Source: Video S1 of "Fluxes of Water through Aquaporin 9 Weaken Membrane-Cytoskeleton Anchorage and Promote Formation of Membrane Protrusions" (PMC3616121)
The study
The authors express fluorescently tagged AQP9 in cultured human HEK-293 cells, image them live, and ask how AQP9 and the actin cytoskeleton relate to membrane protrusions such as filopodia (thin finger-like projections) and blebs.

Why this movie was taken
It tests the role of actin dynamics by using drugs that disturb them. Three living cells stably express GFP-AQP9 (green, the water channel) and are transfected with tagRFP-LifeAct (red, labels actin filaments). Columns, left to right: PBS control, Cytochalasin D (1 µM), Jasplakinolide (caption says 150 nM, main text says 500 nM). Top row: before addition; bottom row: the same cell from about 10 min after addition. Red arrowheads in the lower Cytochalasin D panel mark filopodia the authors picked out. Imaged with a VivaTome structured-illumination system; 5 s between frames, printed clock 0 to 295 s. Intensity adjusted linearly. Scale bar 10 µm.

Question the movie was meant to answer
Do the filopodia and their movements differ before and after each treatment, and if so, how?

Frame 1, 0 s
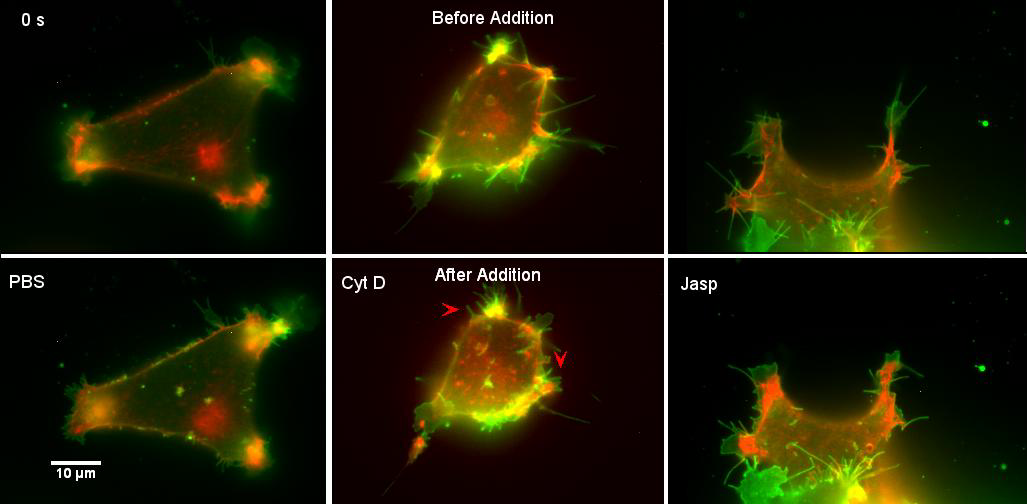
These HEK-293 cells hold their shape with a cortical actin network and push out filopodia. In filopodia generally, bundled filaments grow at the tip by adding monomers at their barbed ends, while retrograde flow and disassembly draw the bundle back, so length and movement depend on turnover. AQP9 is a membrane channel passing water and small solutes such as glycerol; its GFP tag outlines even thin protrusions, while LifeAct reports filaments. Cytochalasin D caps barbed ends; jasplakinolide stabilises filaments and can deplete free monomer. The experiment asks whether filopodia still form and move when turnover is blocked in either way.

Before addition, all three cells are spread, with LifeAct concentrated at corners and along edges and AQP9 marking filopodia beyond it, longest in the cell destined for cytochalasin. About ten minutes after addition, that cell has gathered LifeAct into a dense clump inside its lower-left process, which held almost none before, probably as severed or capped filaments aggregate. Its right flank and lower edge carry mostly short stubs, though a fan at the top and a few long filopodia persist. After jasplakinolide, LifeAct is heavier in the two arms and one long projection has shortened. The PBS cell also changed, gaining short protrusions along its edges, so some remodelling happens without drug. A single frame cannot show whether any filopodium is moving.

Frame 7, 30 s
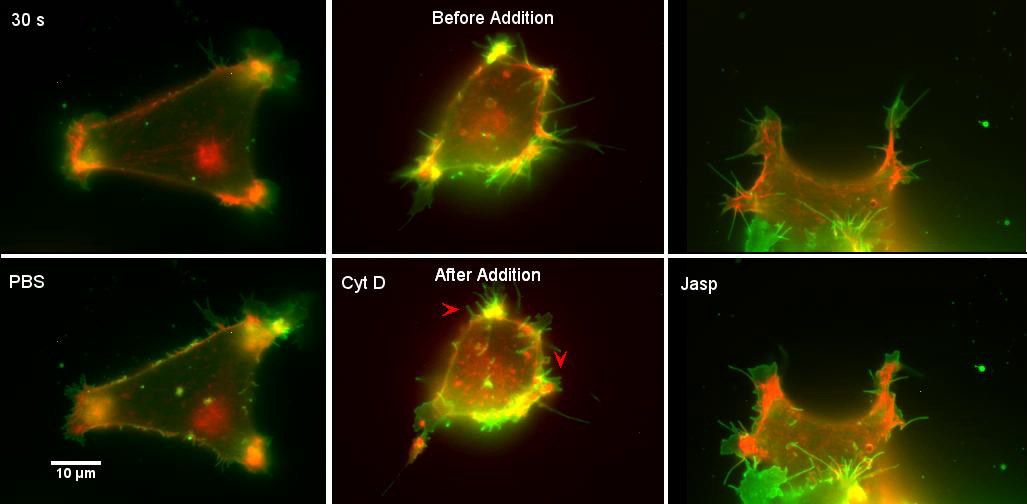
Over these 30 s the untreated cells push out and redirect thin protrusions while their bodies and LifeAct-rich corners nearly hold still. The cell imaged before PBS drives an AQP9-marked sheet about 1.5 µm further from its upper right corner, and a small second sheet emerges at the lower right corner; probably branched actin assembly pushes both. In the cell destined for cytochalasin, the long filopodia on one flank change angle and the lowest group reaches about 1 µm further out, while the thin lower-left sheet spreads a little along its thread. The jasplakinolide cell before drug also rearranges fine projections at its arm tips. Tip growth, retrograde flow and swinging of the shafts could all move filopodia, and tilting out of focus could make one seem shorter.

After cytochalasin, the short filopodia, including those at the arrowheads, stay largely in place, and the LifeAct spots persist without rebuilding a continuous network. The jasplakinolide-treated arms also keep nearly the same outline. Both fit slowed turnover, but PBS-treated edges shift only modestly too, so 30 s is too short to call either drug-treated cell arrested.

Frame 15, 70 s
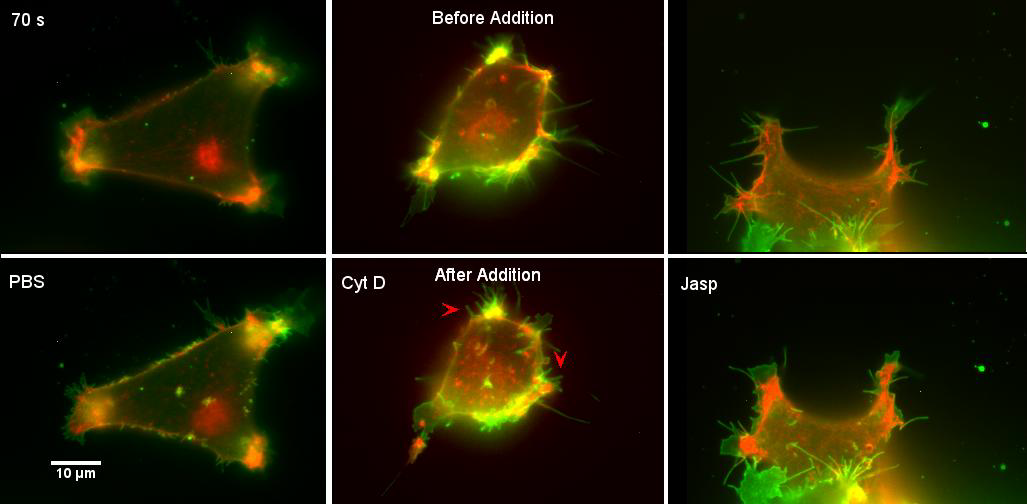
Untreated cells keep building and losing thin protrusions at their corners while their bodies stay anchored. Before PBS, the AQP9-marked sheet at the upper right corner spreads further until about 40–45 s, then blurs and by 70 s only ruffled remnants remain, so it has withdrawn or lifted from the substrate. Over the same time a sheet spreads from the lower right corner and a LifeAct spike comes to point into it. Probably branched actin spreads these sheets while bundles form their ribs. Before cytochalasin, the flank filopodia swing again and a new long one extends below them, the pointed sheet at the lower left corner withdraws, and the sheet under it gains a sharper rib. After PBS, the upper right sheet reshapes, with fine ribs shifting within it, so handling alone has not stopped protrusion.

After cytochalasin, the filopodia at the arrowheads keep nearly the same length and place, and the LifeAct spots barely move, as expected if capped barbed ends cannot add monomer. The contrast with PBS is now clearer. The jasplakinolide-treated cell is not wholly still: one arm-tip sheet alters its outline slightly and a faint projection beside it becomes sharper. That projection may simply have tilted into focus, so it does not demonstrate new growth.

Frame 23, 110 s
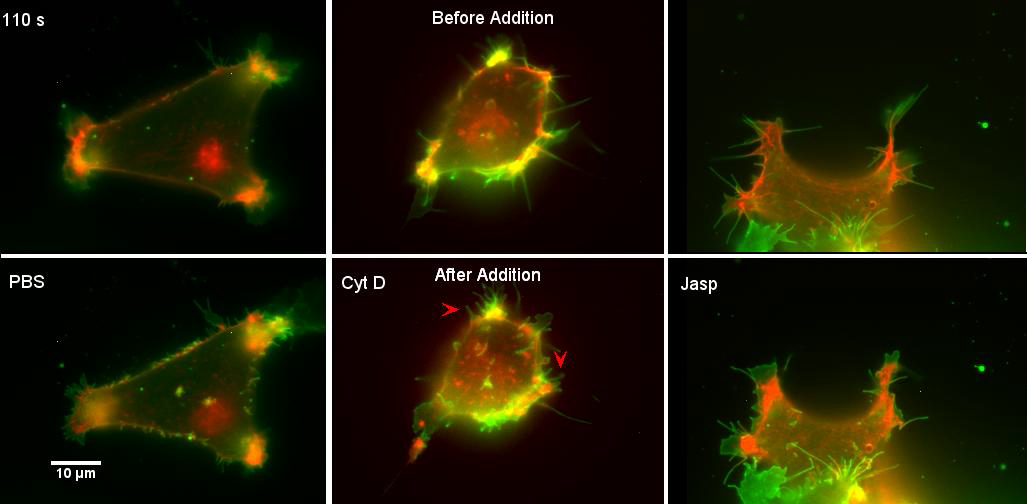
Actin-driven protrusion continues in the untreated and PBS cells, with sheets advancing at one place while withdrawing at another. Before PBS, the AQP9-marked sheet at the lower right corner withdraws from its outer side over about 20 s, and a new rounded lobe then spreads below the same LifeAct-rich corner, so assembly has probably shifted along the edge. After PBS, the thin sheet at the upper right corner spreads further outward, showing that this cell can still advance membrane. Before cytochalasin, the lower-left sheet shortens while a side filopodium and others along the lower edge become longer or tilt into view. The jasplakinolide cell before drug extends a left-arm filopodium by about 1.6 µm in 40 s, while its right arm-tip sheet folds into one narrow blade.

After cytochalasin, one short filopodium at the right arrowhead swings outward and its tip reaches about 1 µm further between 70 and 90 s, so it is not frozen. Swinging into focus could account for this without tip growth. Its neighbours and the LifeAct spots barely change. After jasplakinolide, the arms hold their outline; the faint projection noted earlier tilts and looks shorter but remains beside the left arm.

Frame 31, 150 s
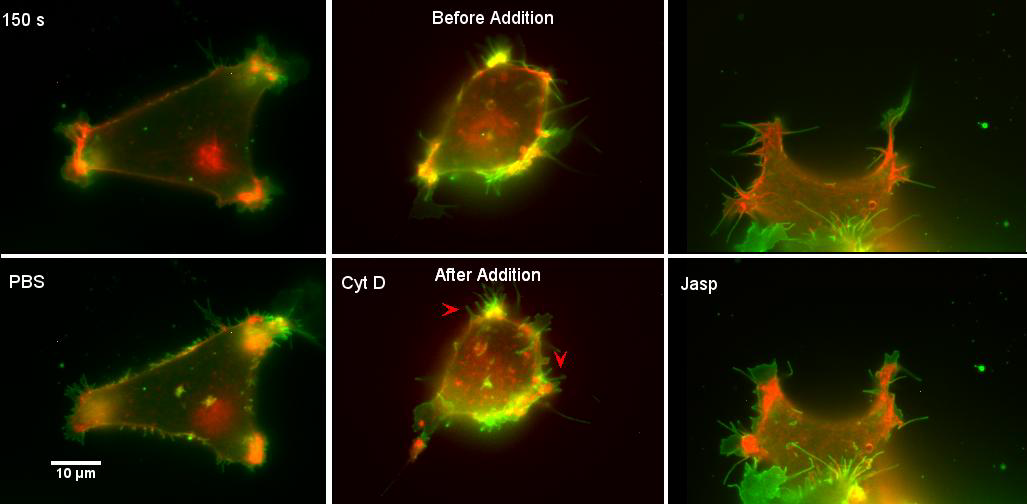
The untreated cells keep recycling their protrusions, building and dismantling them at the same anchored corners within tens of seconds. Before PBS, the rounded lobe below the lower right corner shrinks back and is nearly gone by 150 s, while a small AQP9-marked sheet appears on that corner's outer side and a larger one opens from the upper right corner. The LifeAct-rich bases stay, so probably local assembly shifts around stable adhesions. Before cytochalasin, the narrow lower-left protrusion broadens into a sheet and a rounded sheet fills in between filopodia on the right flank, as long filopodia on the lower edge shorten or tilt away. The jasplakinolide cell before drug bends and narrows its right arm-tip projection.

After PBS, the upper right sheet reorganises and a straight, spike-like rib sharpens along its lower side, possibly by filament bundling or membrane folding. The cytochalasin-treated filopodia at the arrowheads and the LifeAct spots nearly hold their places. After jasplakinolide, the projection beside the left arm kinks into a hook within one 5 s step, then keeps that shape. In other work, filopodia buckle as twist builds in their actin shaft (PMC8960877); flow in the medium could also bend it. Stabilised filaments therefore do not prevent bending, although the arm sheets change only slightly.

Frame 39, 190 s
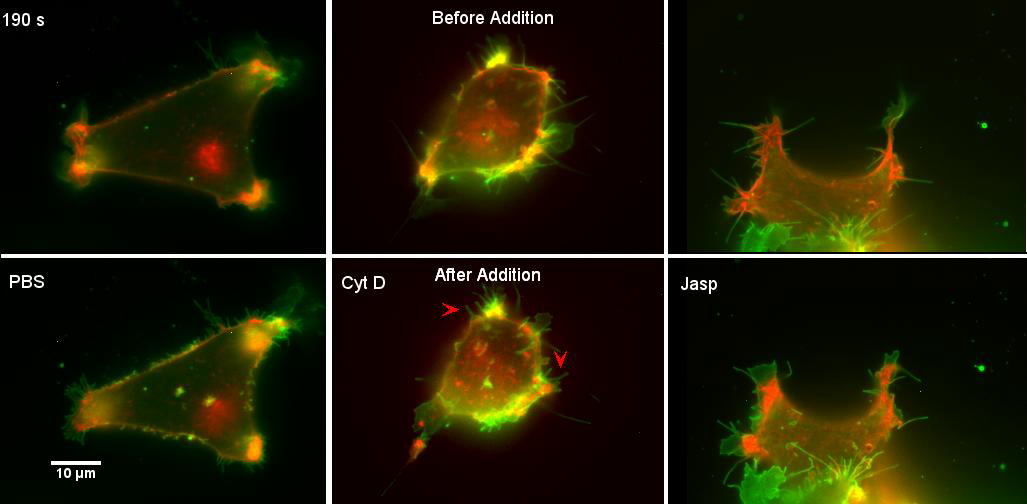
The untreated cells keep withdrawing sheets and redeploying protrusions around fixed corners. Before cytochalasin, the outer part of the lower-left sheet narrows from about 8 to 4 µm in 40 s and tapers into a thin thread, while the rounded sheet on the right flank enlarges and a filopodium on the left flank becomes longer or tilts into view. Probably branched actin disassembles faster than it is replaced in one sheet and slower in the other. Before PBS, LifeAct at the left corner thins from a continuous bar towards two foci joined by a weak bridge, so even this anchored actin reorganises. The jasplakinolide cell before drug curls and shortens its right arm-tip projection.

After PBS, the upper right sheet loses the straight rib on its lower side and narrows into an upward-pointing, wavy fold, so that rib was transient. Loss of adhesion and lifting could contribute alongside actin disassembly.

After cytochalasin, the right arrowhead filopodium bends its tip further outward without clear lengthening, while the LifeAct spots hold. After jasplakinolide, the membrane margin of the lower-left foot stays put, but the LifeAct mass behind it is now about 0.8 µm further inward than at the start. Both drugs thus suppress sheet advance more than they stop all movement.

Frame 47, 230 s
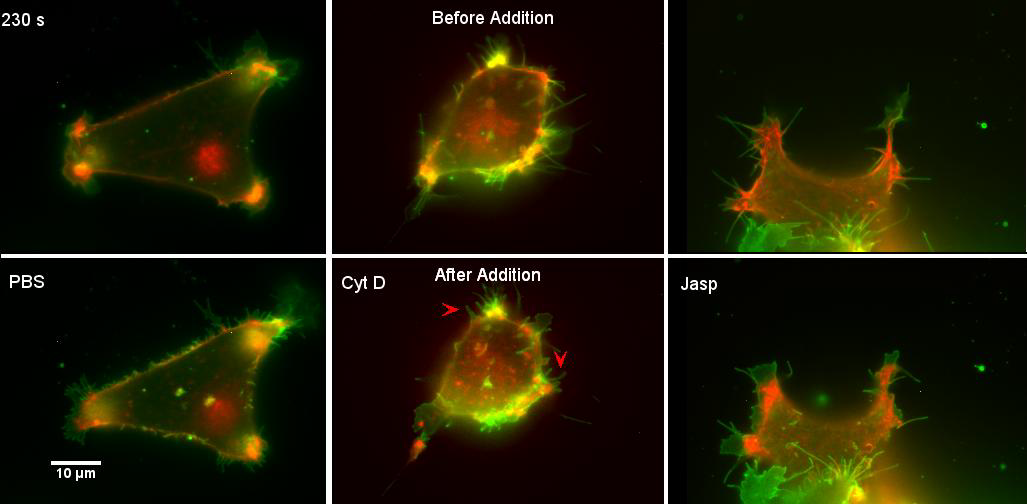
The untreated cells keep exchanging broad sheets for bundles and back. Before cytochalasin, the lower-left sheet collapses to a narrow spindle around a bright AQP9-marked rod, leaving one side filopodium, while the rounded sheet on the right flank persists with only slight withdrawal. Probably a bundle survives as the branched network around it disassembles. Before PBS, the LifeAct bridge at the left corner is lost, leaving two separate foci. The jasplakinolide cell before drug uncurls its right arm tip into a broader, leaf-like extension, and an AQP9-bright neighbour spreads a wide sheet between its filopodia.

After PBS, the upper right sheet loses its sharp fold and becomes diffuse, which fits lifting from the substrate as well as breakdown. At the left corner LifeAct draws inward while the tips of the fine AQP9-marked protrusions stay in place, so these lengthen as retraction fibres do.

The cytochalasin-treated filopodia and LifeAct spots nearly hold. The jasplakinolide-treated arms keep their outer membrane, but LifeAct keeps creeping inward at the lower-left foot. A blurred AQP9 signal appears beyond that cell's concave edge within about 5–10 s. It has no visible connection to the cell, so it is probably a drifting vesicle or fragment, although an out-of-focus bleb remains possible.

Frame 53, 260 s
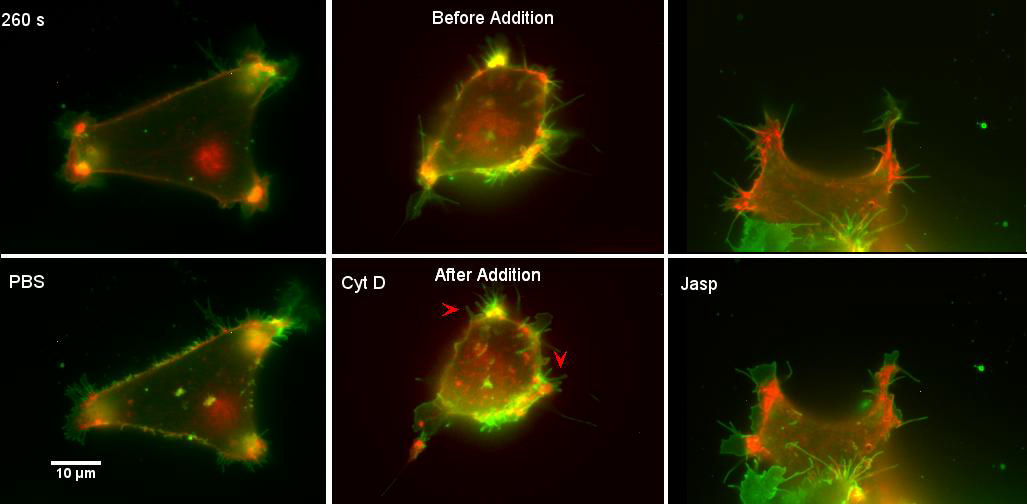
The blurred AQP9-bearing body beside the jasplakinolide-treated cell travels roughly 9 µm along the concave edge in 30 s, in steps of about 1–2 µm, and ends at the base of the right arm. Its shape changes on the way, as if it were tumbling. A bleb stays rooted where it forms, so this makes the bleb reading unlikely; it is probably a membrane vesicle or fragment drifting in the medium, and its motion says little about the cell's actin. The cell itself keeps its arms and fringing sheets almost unchanged, apart from LifeAct drawing slightly further inward at the lower-left foot, and the cytochalasin-treated filopodia and LifeAct spots also hold.

Untreated cells keep turning over protrusions. Before jasplakinolide, the leaf-like right arm tip narrows and curls again. Before cytochalasin, the side filopodium of the lower-left process swings downward and its thin thread looks shorter, though that thread is near the limit of detection. The rounded sheet on the right flank persists and pulls in slightly as the filopodium at its upper side blurs and shortens or tilts away.

After PBS, the upper right sheet changes little in extent and shows finer ribs, while LifeAct at the left corner continues to withdraw behind its fine protrusions.

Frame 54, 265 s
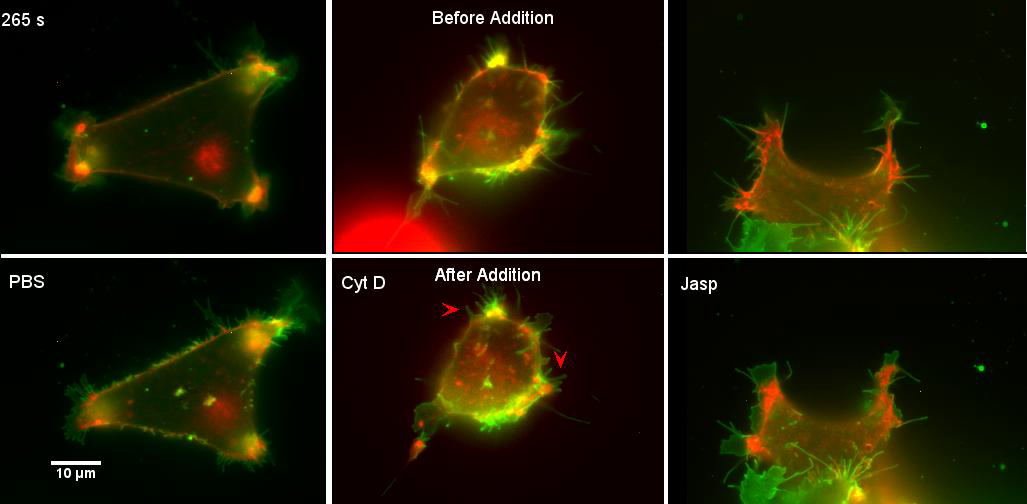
The abrupt flood of red-channel signal beside the lower-left process of the cell before cytochalasin is probably not actin assembly in that cell. Within one 5 s step a saturated, soft-edged dome whose visible part is about 25 µm across appears from beyond the field, which is far too large and fast for filament growth. A much weaker glow had entered below the cell's other side one step earlier, as if the source were sweeping past. It is probably a strongly fluorescent floating cell or debris passing out of focus. It shows little obvious AQP9, though saturation or movement between channel exposures could hide it. LifeAct intensity near it cannot be read in this frame.

The cell keeps its anchored corner and process. One side spur seems to separate from its neighbour, consistent with continued filopodial swinging; the thin tip looks longer, but the glow may simply make it easier to see.

After cytochalasin, filopodia and LifeAct spots hold. After jasplakinolide, the arms also hold, while the AQP9-bearing body dims and blurs against the right arm, as expected for material drifting out of focus. PBS edges change little over 5 s.

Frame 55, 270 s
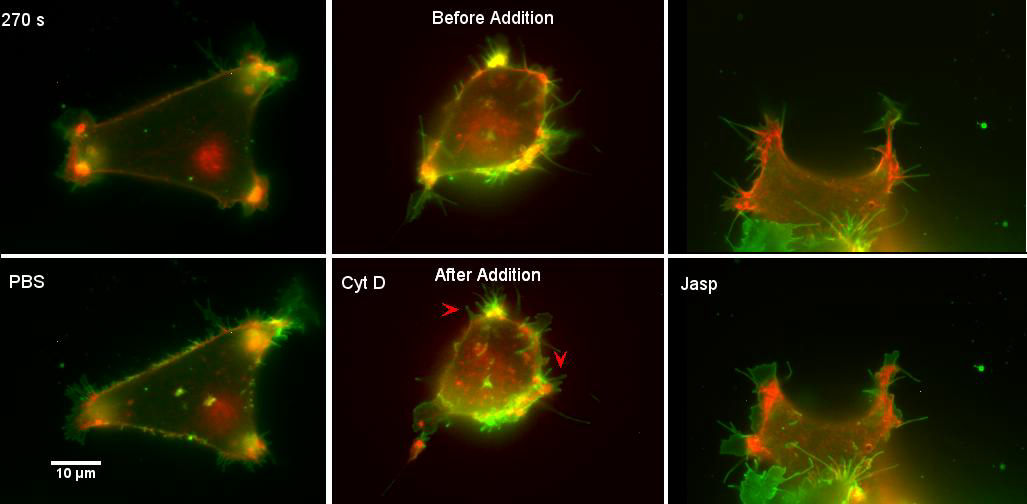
The flood of red-channel signal is gone within one 5 s step, and the cell awaiting cytochalasin is left with the same LifeAct-rich corner and lower-left process. Actin filaments could not build and clear a structure that large this quickly, and the cell shows no contraction or recoil, so the passing fluorescent cell or debris suggested earlier remains the best explanation. With the glow gone, the process still carries its AQP9-marked sheet and two separate side spurs, which supports the spur separation as real. Its thin tip is again faint and looks slightly shorter. The extra length noted at 265 s was therefore probably mostly backlighting, although a small retraction or tilt is possible.

Before PBS, a compact LifeAct focus brightens behind the upper right corner, where signal had been building for about 25 s. It may be a local actin patch forming at the membrane, although existing filaments moving into focus could look similar. After PBS, the upper right sheet changes only subtly. The cytochalasin-treated filopodia and LifeAct spots and the jasplakinolide-treated arms hold their places; 5 s is too short to add to the comparison between treatments.

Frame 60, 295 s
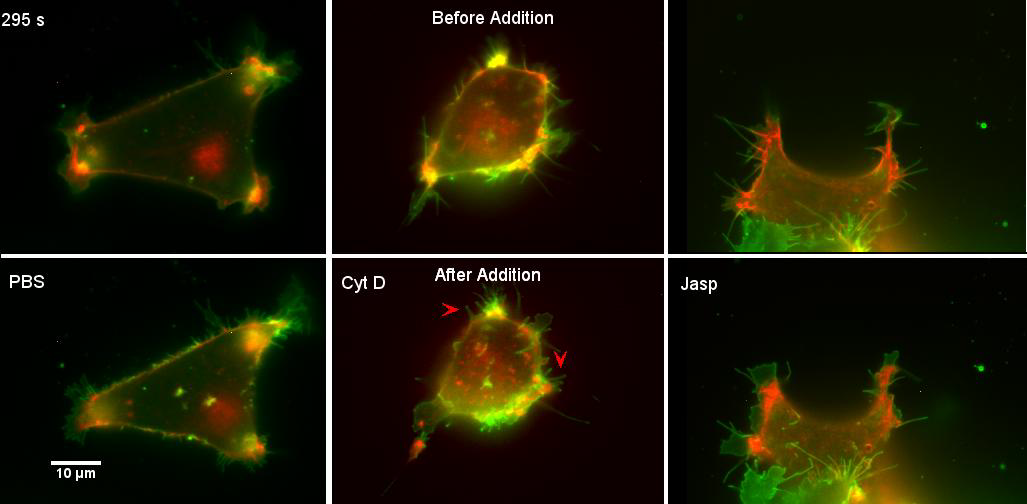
To the end of the recording, the untreated and PBS cells keep remodelling their protrusions. Before jasplakinolide, the right arm tip folds from a leaf into a hook while the left tip reaches further out. Before PBS, the LifeAct focus brightens to a plateau about 2 µm across and fine projections lengthen or tilt into view at the upper right corner. Before cytochalasin, filopodia fan out along the lower right edge. After PBS, the broad upper right sheet narrows into a ribbed, finger-edged fringe, probably as membrane withdraws between actin bundles.

The cytochalasin-treated filopodia and LifeAct spots stay put. The jasplakinolide-treated arms keep their membrane outline, while LifeAct in the lower-left foot now lies about 1.6 µm inward of its starting place. Stabilised actin is probably still pulled inward; in nerve growth cones, myosin II contraction outlasts blocked turnover in jasplakinolide (PMC3281045). Beside that cell, the AQP9-bearing body passes the right arm, briefly sharpens and moves away, while a second crosses the concave gap in the same direction. Their shared course fits flow in the medium.

Over 295 s, both drugs suppress spreading and renewal of protrusions, so these appear to need actin turnover, whether blocked by capping or by stabilisation. Swinging, bending and slow inward movement can continue. The drug effect needs more cells to be called general.

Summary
HEK-293 cells hold their shape with LifeAct-rich actin at corners and edges, and send out filopodia and thin sheets marked by AQP9. In general, such protrusions move through filament assembly at barbed ends balanced by retrograde flow and disassembly.

Before addition, protrusions kept turning over while cell bodies stayed anchored. In the cell destined for PBS, an upper right sheet spread until about 40–45 s and was lost by 70 s. In the cell destined for cytochalasin, flank filopodia swung from the first 30 s, a rounded sheet grew on the right flank by 190 s and persisted, and the lower-left sheet was broad at 150 s, then collapsed around a rod by 230 s. The jasplakinolide cell's right arm tip curled, opened and hooked between 190 and 295 s.

About 10 min after PBS, remodelling continued: the upper right sheet spread by 110 s, narrowed by 190 s and ended as a finger-edged fringe. After cytochalasin, many filopodia were already shorter at 0 s and LifeAct had clumped in the lower-left process; most then changed little, but one filopodium at the right arrowhead swung out about 1 µm at 70–90 s. After jasplakinolide, LifeAct was heavier in the arms and the membrane outline barely changed, yet one projection kinked into a hook at 115–120 s and LifeAct in one foot crept about 1.6 µm inward. The red-channel flood at 265 s was probably passing material.

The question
Yes, movements differ. Over 120 s, the share of the AQP9 pattern that rearranged fell by about 28% after PBS, 64% after cytochalasin and 55% in the arms after jasplakinolide. Both drugs therefore suppress the spreading and renewal of protrusions well beyond the change with PBS; compare 0, 110, 190 and 295 s. Cytochalasin leaves many filopodia shorter, though a few long ones persist. Jasplakinolide leaves projections standing, with one long projection shortened. Swinging, bending and inward movement continue, so "strongly slowed" is safer than "arrested". Jasplakinolide also quieted the neighbouring AQP9-bright protrusions in the same field, but that is still one dish. The answer is clear for movement in these cells and only partial overall: there is one field per condition, the onset is not recorded, and tilting out of focus can mimic length change. The slowing supports a need for actin turnover, not a role for AQP9 itself.

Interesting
1. After jasplakinolide, LifeAct creeps inward at the lower-left foot while the AQP9-marked membrane beyond it stays (about 110–295 s). Stabilised filaments may still be pulled by myosin II, as in growth cones (PMC3281045). The movement is clear, the cause is not. Repeat with blebbistatin and track LifeAct.

2. The PBS cell bears more short protrusions along its edges than before addition, and at its left corner they lengthen as LifeAct withdraws behind fixed tips (150–295 s). Retraction fibres are likely at that corner; elsewhere handling or illumination could contribute. Compare undisturbed, mock-handled and low-light cells, tracking edges through the missing 10 min.

3. Blurred AQP9-bearing bodies drift past the jasplakinolide-treated cell, one travelling about 9 µm in 30 s (230–260 s). They may be shed vesicles or fragments of AQP9 membrane. Drift is likely, the origin unknown: none was seen leaving a cell. Collect medium from treated and control cells, count GFP-positive vesicles and test for vesicle markers and cell death.

